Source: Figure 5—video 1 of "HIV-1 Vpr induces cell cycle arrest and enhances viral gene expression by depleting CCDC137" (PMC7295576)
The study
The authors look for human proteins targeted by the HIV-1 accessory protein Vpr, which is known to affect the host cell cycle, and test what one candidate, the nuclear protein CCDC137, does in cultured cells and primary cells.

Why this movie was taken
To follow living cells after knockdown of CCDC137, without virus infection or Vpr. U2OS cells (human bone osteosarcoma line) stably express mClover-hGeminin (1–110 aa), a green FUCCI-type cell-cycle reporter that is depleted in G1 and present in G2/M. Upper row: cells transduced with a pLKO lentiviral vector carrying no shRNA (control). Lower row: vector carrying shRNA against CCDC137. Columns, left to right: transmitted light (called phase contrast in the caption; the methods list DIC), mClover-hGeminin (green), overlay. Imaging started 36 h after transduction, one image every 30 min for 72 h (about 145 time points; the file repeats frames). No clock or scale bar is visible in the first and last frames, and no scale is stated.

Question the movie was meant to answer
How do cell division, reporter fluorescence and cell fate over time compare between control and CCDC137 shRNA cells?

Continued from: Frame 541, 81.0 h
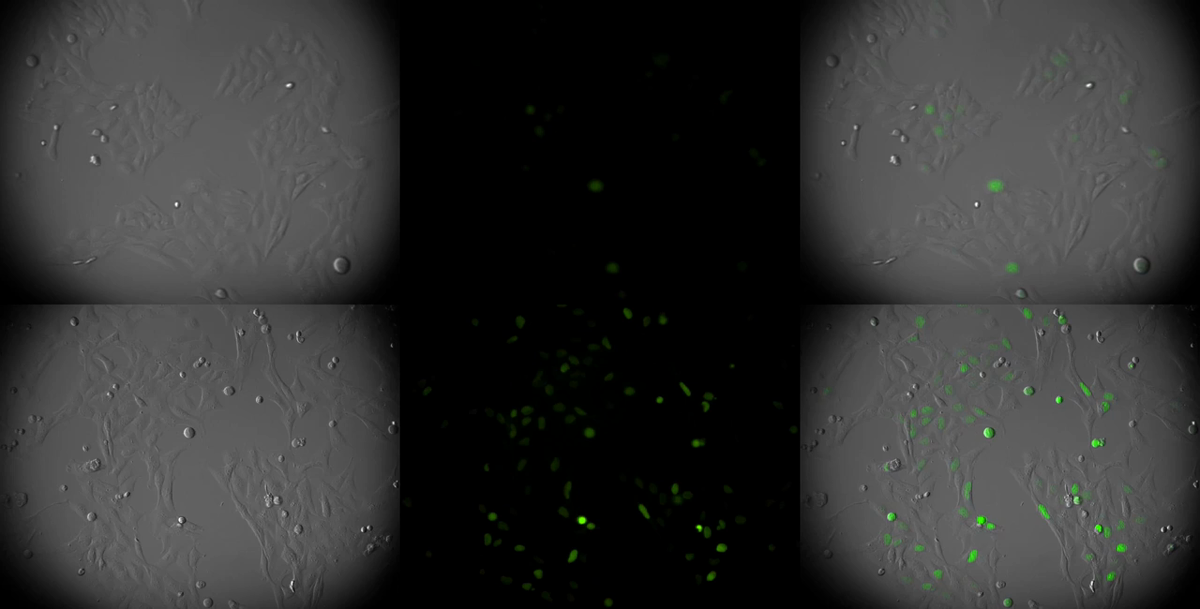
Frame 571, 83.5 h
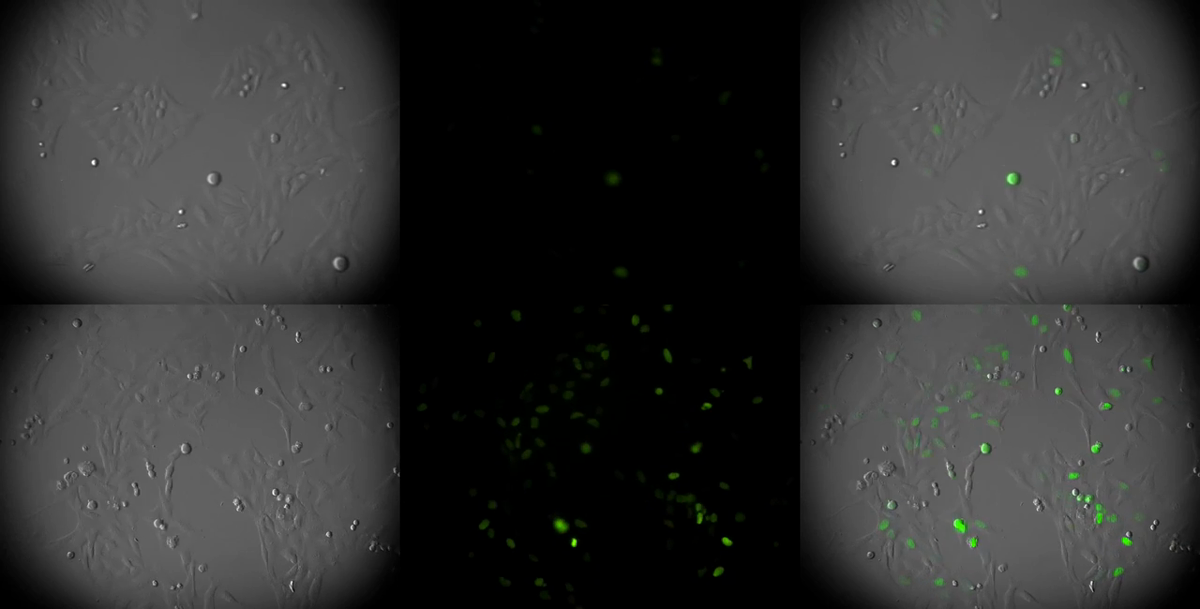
Knockdown cells that have been slow in S/G2 can still divide quickly once they commit to mitosis. The elongated nucleus near the centre, positive since at least 76.5 h, and a similar neighbour round up together by 83.0 h and lose their geminin by 83.5 h. A brighter, spindle-shaped positive cell rounds by 82.0 h and is nearly dark by 82.5 h. The delay in these cells therefore probably lies before mitosis, and APC/C activation is intact.

Others do not get through. The rounded, positive cell near the centre is still undivided after at least 5.5 h, strengthening the case for mitotic arrest or death. The brightest cell near the lower edge becomes broad and two-lobed without losing reporter. The condensed body in the right-hand cluster lengthens at 83.0 h and lies against other positive nuclei at 83.5 h; fragmentation and crowding cannot be told apart here. A nucleus beside the brightest cell has just compacted; mitosis or death is possible.

In the control, one of the two long-positive nuclei rounds up by 83.0 h, probably entering mitosis late, while others form reporter-poor rounded clusters.

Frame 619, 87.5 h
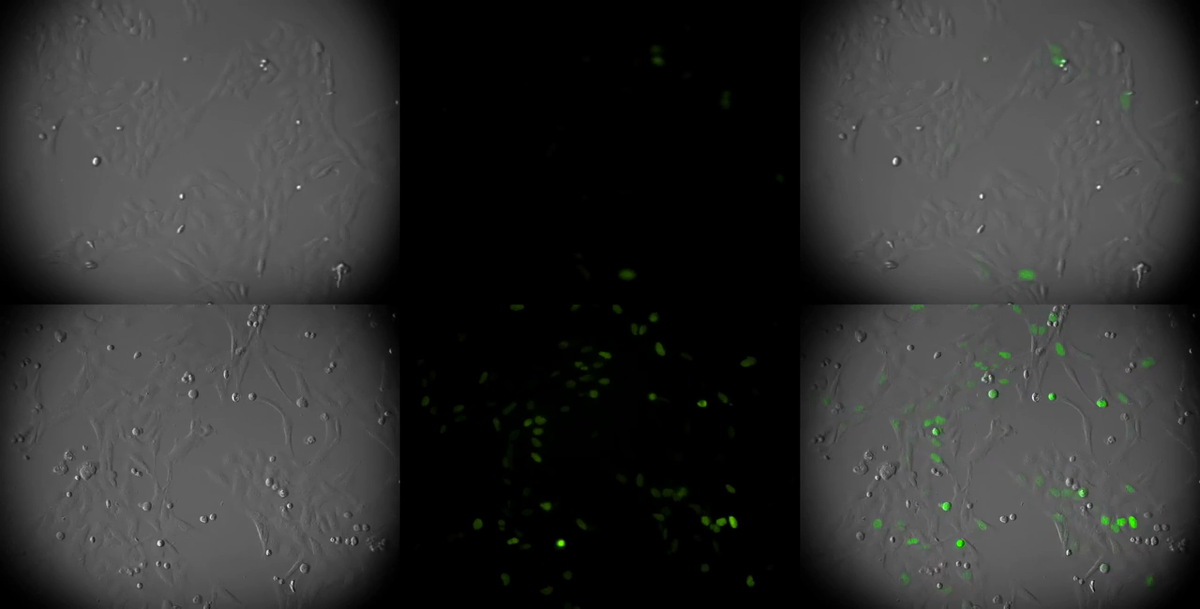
Some knockdown cells get out of a prolonged mitosis while others die with geminin intact. The rounded, positive cell near the centre finally loses its reporter by 84.0 h, splitting into an irregular chain of lobes, then two spreading bodies by 85.0 h. This was therefore a delay of about six hours ending in division, though the shape suggests that the division was abnormal. A neighbouring rounded cell holds its reporter from 84.0 to 86.0 h and is dark by 86.5 h, another slow mitosis.

The nucleus that compacted beside the brightest lower cell was dying: that cell blebs into a star shape at 84.0 h, then shrinks to a small bright body that persists. The brightest cell resolves into two rounded, positive bodies by 84.5 h, before either clears geminin; one or both are probably dying, but they could be two cells that had lain together. In the right-hand cluster, the condensed nucleus appears to have relaxed into an oval among its neighbours, so it was probably not fragmenting. Many attached nuclei remain positive.

In the control, the late-entering cell is a reporter-poor pair by 84.0 h, a prompt exit after long S/G2. The remaining long-positive nucleus persists, and one rounded control cell becomes ragged, possibly dying.

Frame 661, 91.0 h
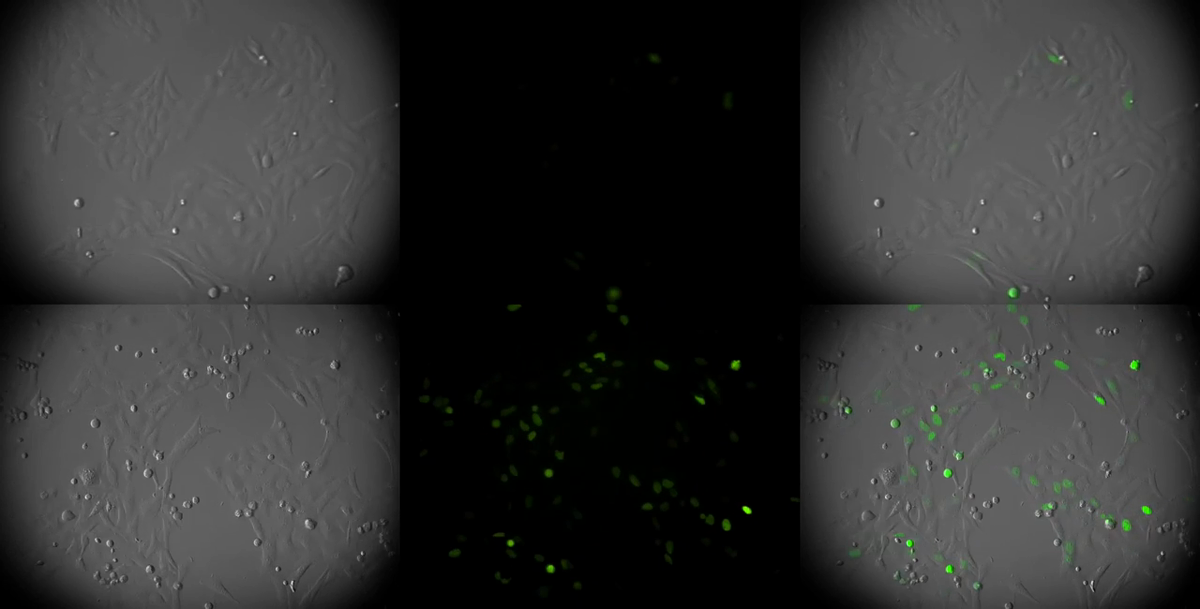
Knockdown cells continue to leave S/G2 individually, but many nuclei keep their geminin. In the right-hand cluster, one nucleus gives way to the broad, bright signal of a rounded cell by 88.0 h. The signal persists through 90.0 h and has largely gone by 91.0 h, leaving a refractile body but no daughters that can be resolved. Slow mitosis with late APC/C activation would fit, but so would death. Its brightest neighbour stays positive throughout. In the upper right, a long-attached nucleus becomes a compact, very bright, lumpy rounded cell by 91.0 h, perhaps entering mitosis.

Another positive cell nearby, rounded with a ring- or crescent-shaped signal until 89.5 h, then elongates without clearing geminin. That is not normal exit; a misshapen nucleus or dying cell is more likely. Clusters of reporter-negative refractile bodies remain widespread, consistent with accumulated death, though some could be recent daughters.

In the control, a large nucleus near the lower edge stays positive until 90.5 h, then rounds by 91.0 h, so late mitotic entry still occurs there too.

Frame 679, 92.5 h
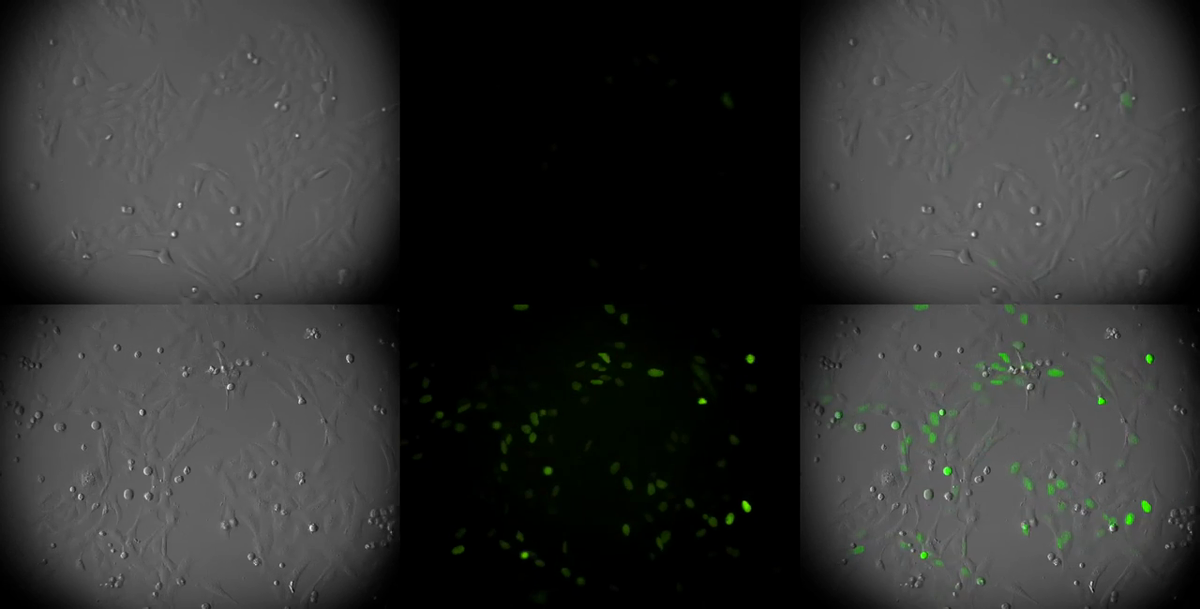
Control cells complete mitosis promptly, while several knockdown cells linger in it or fail. In the control, the rounded, positive cell at the lower edge keeps its geminin through 91.5 h and has lost it by 92.0 h. The positive cell near the top becomes bright and compact at 92.0 h, then is nearly dark beside a rounded pair at 92.5 h, as expected if APC/C switched on as it divided. The last long-positive control nucleus persists.

In the knockdown well, the positive cell with the earlier ring-shaped signal collapses by 91.5 h into a small, bright, uneven body that keeps its reporter, so it is probably dying by nuclear condensation. The presumed late-mitotic cell in the upper right stays bright and lumpy, and a rounded cell left of centre stays positive and undivided for 1.5 h, so mitotic delay or death remains possible in both. Exit still occurs: a rounded cell near the lower edge loses its signal between 92.0 and 92.5 h. Most attached positive nuclei hold their reporter, supporting continued S/G2 delay.

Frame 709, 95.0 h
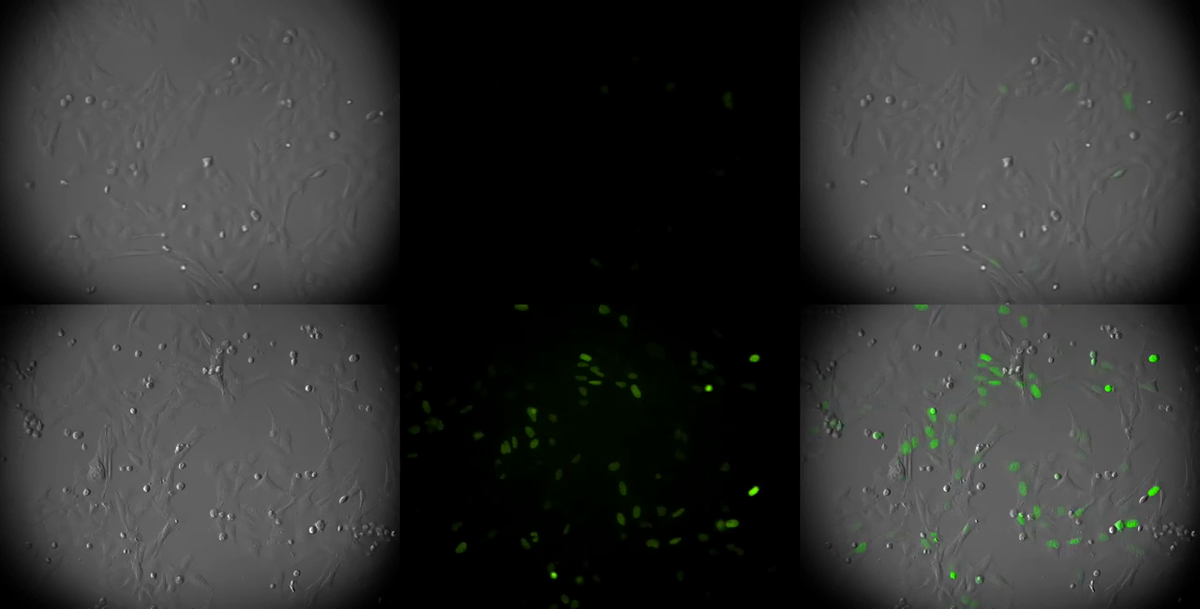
Knockdown cells are still splitting between completed mitosis and probable death. The rounded cell left of centre clears its geminin by 92.9 h, so its exit from mitosis was slow but not blocked. A neighbour in the lower central group is rounded and positive at 92.9 h and has lost that signal by 93.8 h. In the upper right, a spindle-shaped positive cell shortens and rounds by 94.6 h, then is a much dimmer pair by 95.0 h. APC/C therefore probably still works even in these late dividers.

The very bright rounded cell in the upper right, seen since 91.0 h, stays compact, positive and undivided, favouring mitotic arrest or death over normal division. Below it, the collapsed body shrinks further without clearing its reporter, as expected of a dying cell. Most attached positive nuclei persist, including the brightest in the right-hand cluster, consistent with continued S/G2 delay. Reporter-negative refractile clumps remain as probable remnants.

Control cells keep rounding and forming reporter-poor pairs, while their long-positive nucleus is unchanged.

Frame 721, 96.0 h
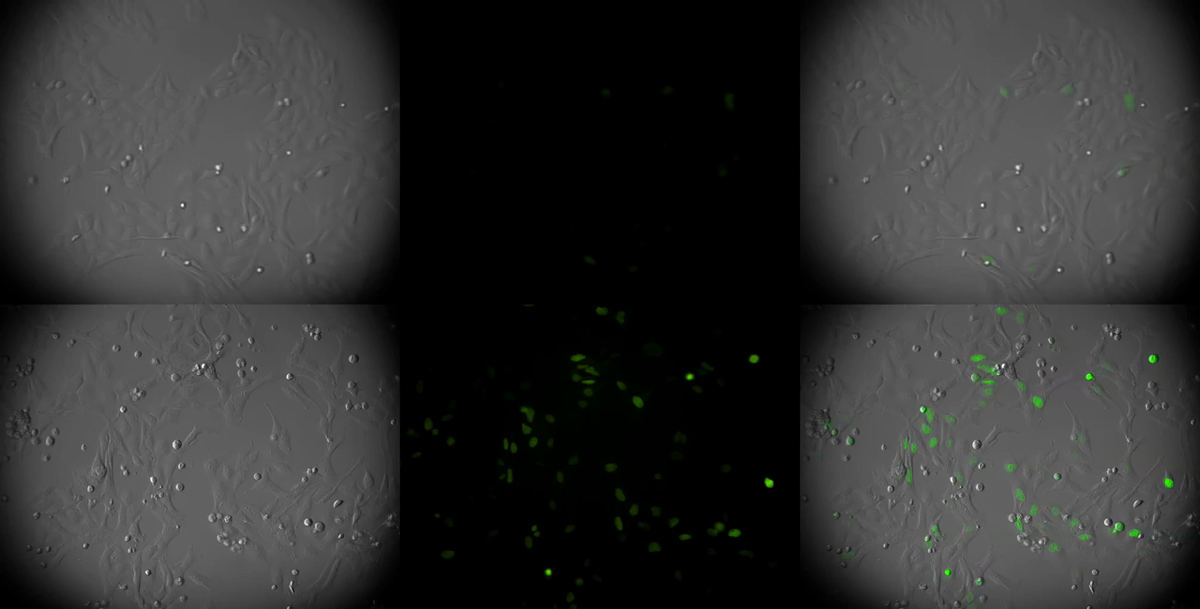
In the knockdown well, APC/C finishes clearing geminin from the late-dividing upper-right pair: the little signal left at 95.0 h is gone by 95.5 h, confirming exit from mitosis. Near the right edge, the very bright, elongated positive nucleus is the brightest member of the right-hand cluster, whose cell has crawled away from the others. It becomes pear-shaped by 95.5 h and compact by 96.0 h as the cell moves, while the cell stays attached. It can be followed back as positive and undivided to at least 74 h, more than 20 h, which is strong single-cell evidence for prolonged S/G2 in a living, motile cell.

Other cells remain unresolved. The bright rounded cell in the upper right has now kept its reporter for over five hours without dividing, and the collapsed body below it drifts but stays positive, consistent with a detached, dying cell. In the lower central group, small paired positive bodies persist, possibly nuclear fragments. Most attached nuclei remain positive, and their shared dimming follows the fading haze.

Several rounded control cells disappear by 96.0 h, probably as reporter-poor daughters respread.

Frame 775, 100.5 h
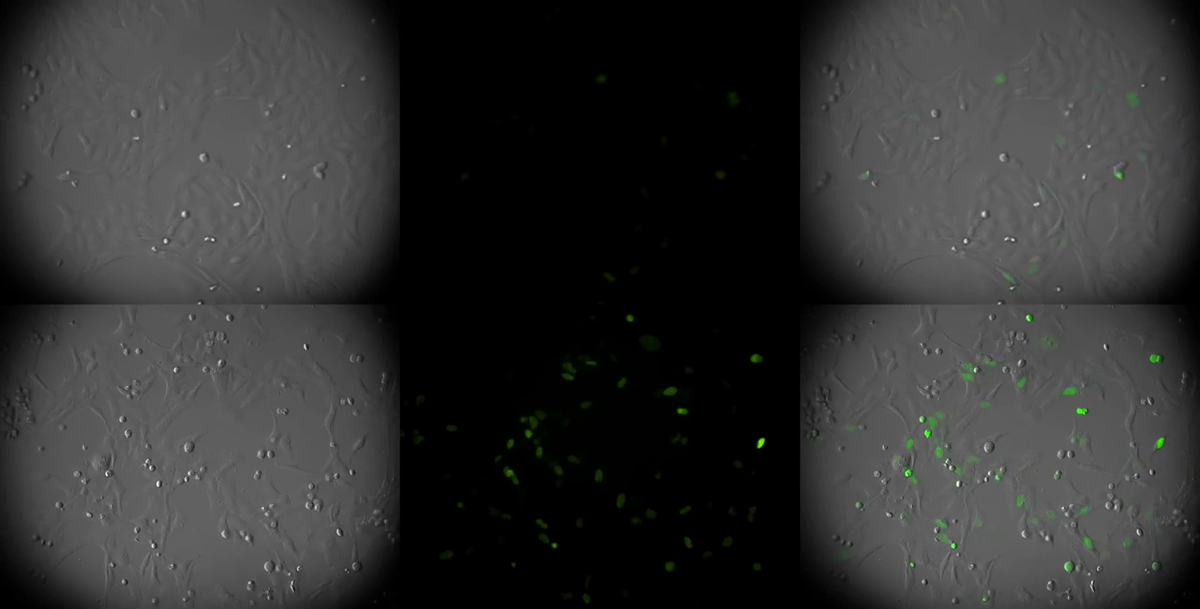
Knockdown cells still enter mitosis late and clear geminin once they exit. In a stack of flattened, parallel nuclei near the top of the well, one cell is stretched at 99.0 h, with reporter trailing from its nuclear signal. A rounded, strongly positive cell stands there at 99.5 h, and by 100.5 h that signal has gone. A nucleus at the upper border also rounds by 99.5 h and is dark by 100.0 h. Both fit prompt APC/C activation.

The small rounded cell beside it has been compact and positive since 96.5 h, suggesting mitotic delay or death. The upper-right rounded cell has now kept its reporter for over nine hours, and the collapsed body below it becomes two-lobed without clearing geminin, probably a dying cell breaking up. The bright right-edge cell elongates and contracts as it crawls over the dish, still attached and positive, so it remains in S/G2 rather than in mitosis.

Control cells divide normally: a group of larger rounded, reporter-poor cells at 96.5 h becomes smaller cells by 97.5 h. One positive control cell rounds by 99.5 h, probably entering mitosis.

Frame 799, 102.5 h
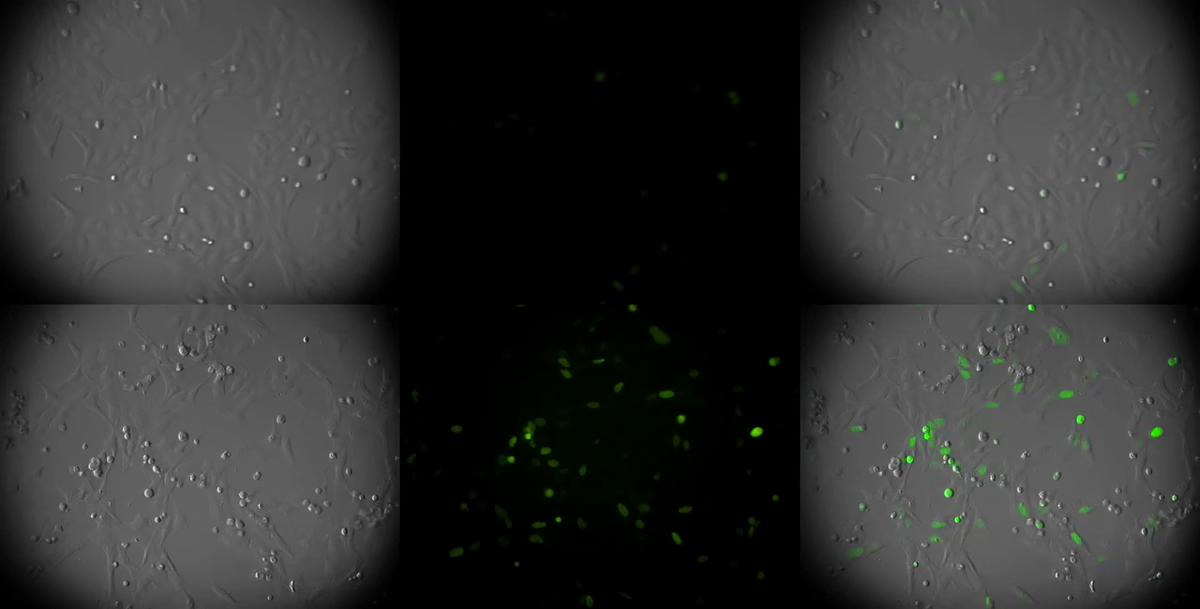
Knockdown cells are still reaching mitosis one by one, and APC/C still clears geminin quickly in those that exit. A central positive nucleus stays attached through 101.5 h, is rounded and bright at 102.0 h and has lost its signal by 102.5 h. A rounded, positive cell near the lower edge also goes dark after 101.0 h. By contrast, a cell left of centre that is rounded by 101.0 h remains positive and undivided, so its exit is slower.

Several cells stay unresolved. The upper-right rounded cell has kept its reporter for over 11 h and now drifts from its place, as a detached, dying cell would. The two-lobed body becomes compact and round again while it sinks toward a pair of attached positive nuclei right of centre; having been condensed for some 11 h, it is still most likely dying. The right-edge cell broadens but stays positive. General brightening again accompanies the haze.

Death probably continues: a large blebbed cell left of centre gives way to a cluster of refractile bodies, consistent with apoptosis, and similar granular clusters spread near the top.

Control cells continue rounding, mostly reporter-poor. One small positive cell and two attached nuclei keep their geminin.

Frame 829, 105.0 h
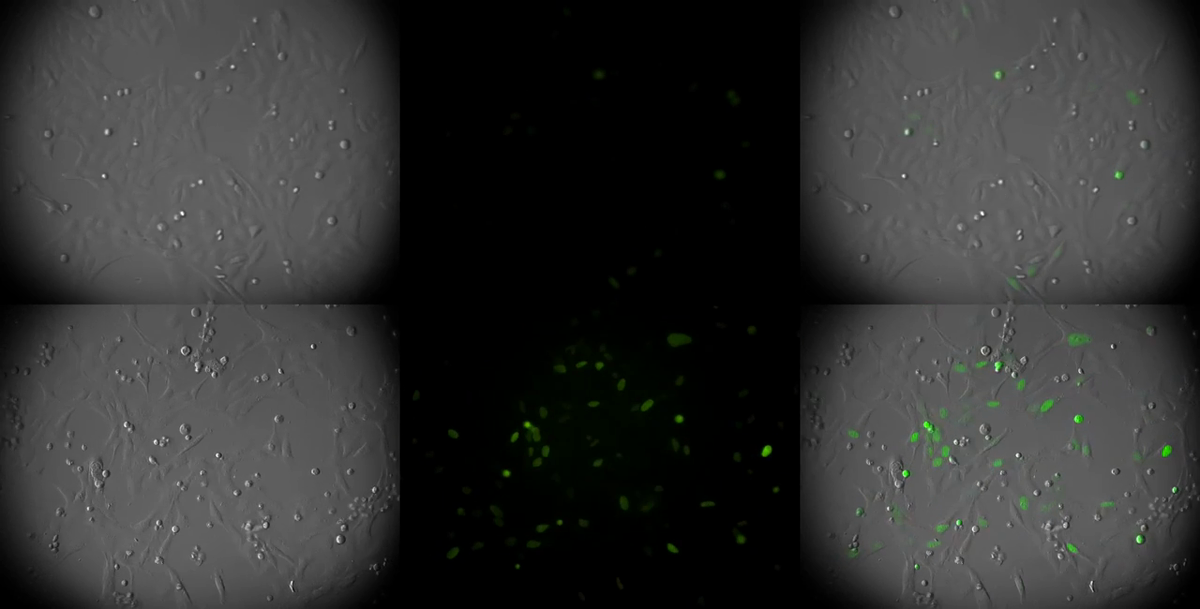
Slow mitosis in the knockdown well can still end in APC/C activation. The rounded cell left of centre is still geminin-positive at 103.0 h but has lost its signal by 103.5 h, so it took roughly two and a half hours, and its daughters cannot be resolved. Many attached nuclei keep their reporter, including an unusually large one near the top. It could have an increased DNA content after failed division, but that is a guess from size alone.

Other knockdown cells do not resolve. A compact cell left of centre stays positive and undivided as it drifts, favouring mitotic delay or death. The compact positive body right of centre is the collapsed cell that came from the upper right; it now sits still with its reporter intact, as a dying cell would. Near the lower right, a positive cell compacts by 103.5 h and holds its reporter to 105.0 h. The bright right-edge cell changes shape as it moves, without clearing geminin. Refractile bodies near the top form a persistent chain, probably apoptotic remnants.

In the control, one of the two attached positive nuclei becomes compact as its cell rounds by 105.0 h, probably entering mitosis.

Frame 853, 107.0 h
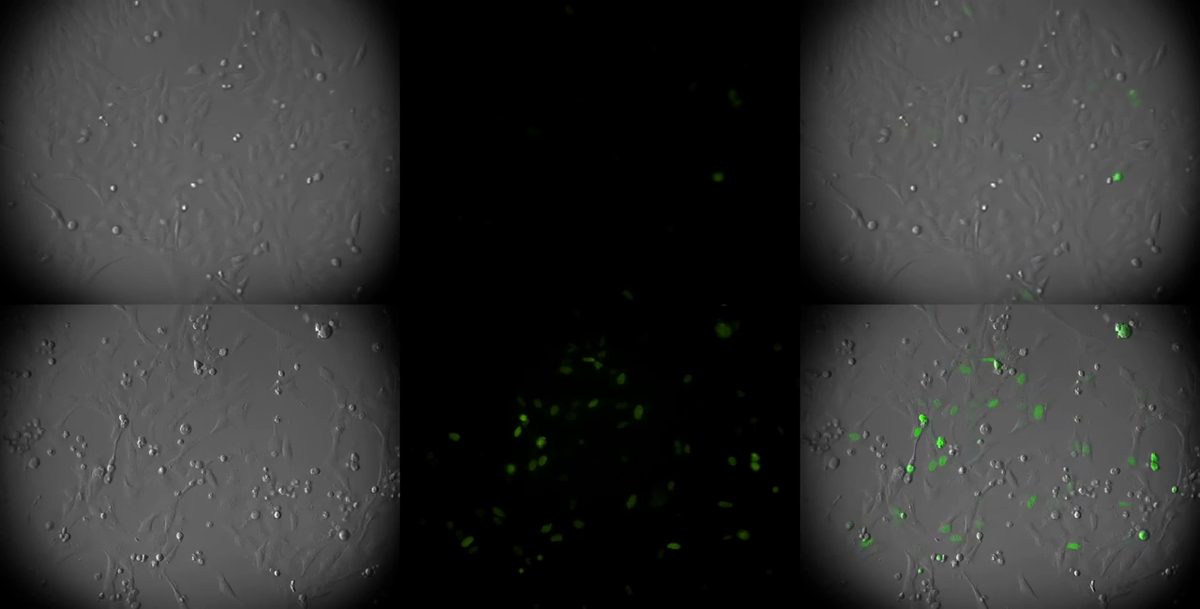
Knockdown cells that reach mitosis late still split between clean exit and failure. A central cell rounds up positive by 106.0 h and is nearly dark by 106.5 h, a prompt APC/C response. The bright right-edge cell, which stayed attached and positive for some 30 h, rounds up at 106.5 h and cleaves into two rounded, still positive daughters at 107.0 h. A very long S/G2 can therefore still end in division, with geminin destruction lagging slightly behind cleavage.

The compact body right of centre loses its reporter between 106.0 and 106.5 h for a different reason: it shrinks to a small refractile remnant with no daughters, so this is probably the end of a slow death, with leakage or breakdown of the reporter, and not mitotic exit.

The unusually large nucleus near the top stays attached until 106.0 h, then collapses into a bright, rounded cell that is broad and lumpy by 107.0 h. It may be entering an abnormal mitosis, but blebbing death is equally possible. A positive cell left of centre has just rounded up, and refractile clumps remain widespread.

In the control, the cell that rounded at 105.0 h is a pair by 105.5 h and dark by 106.0 h, while one compact positive cell persists.

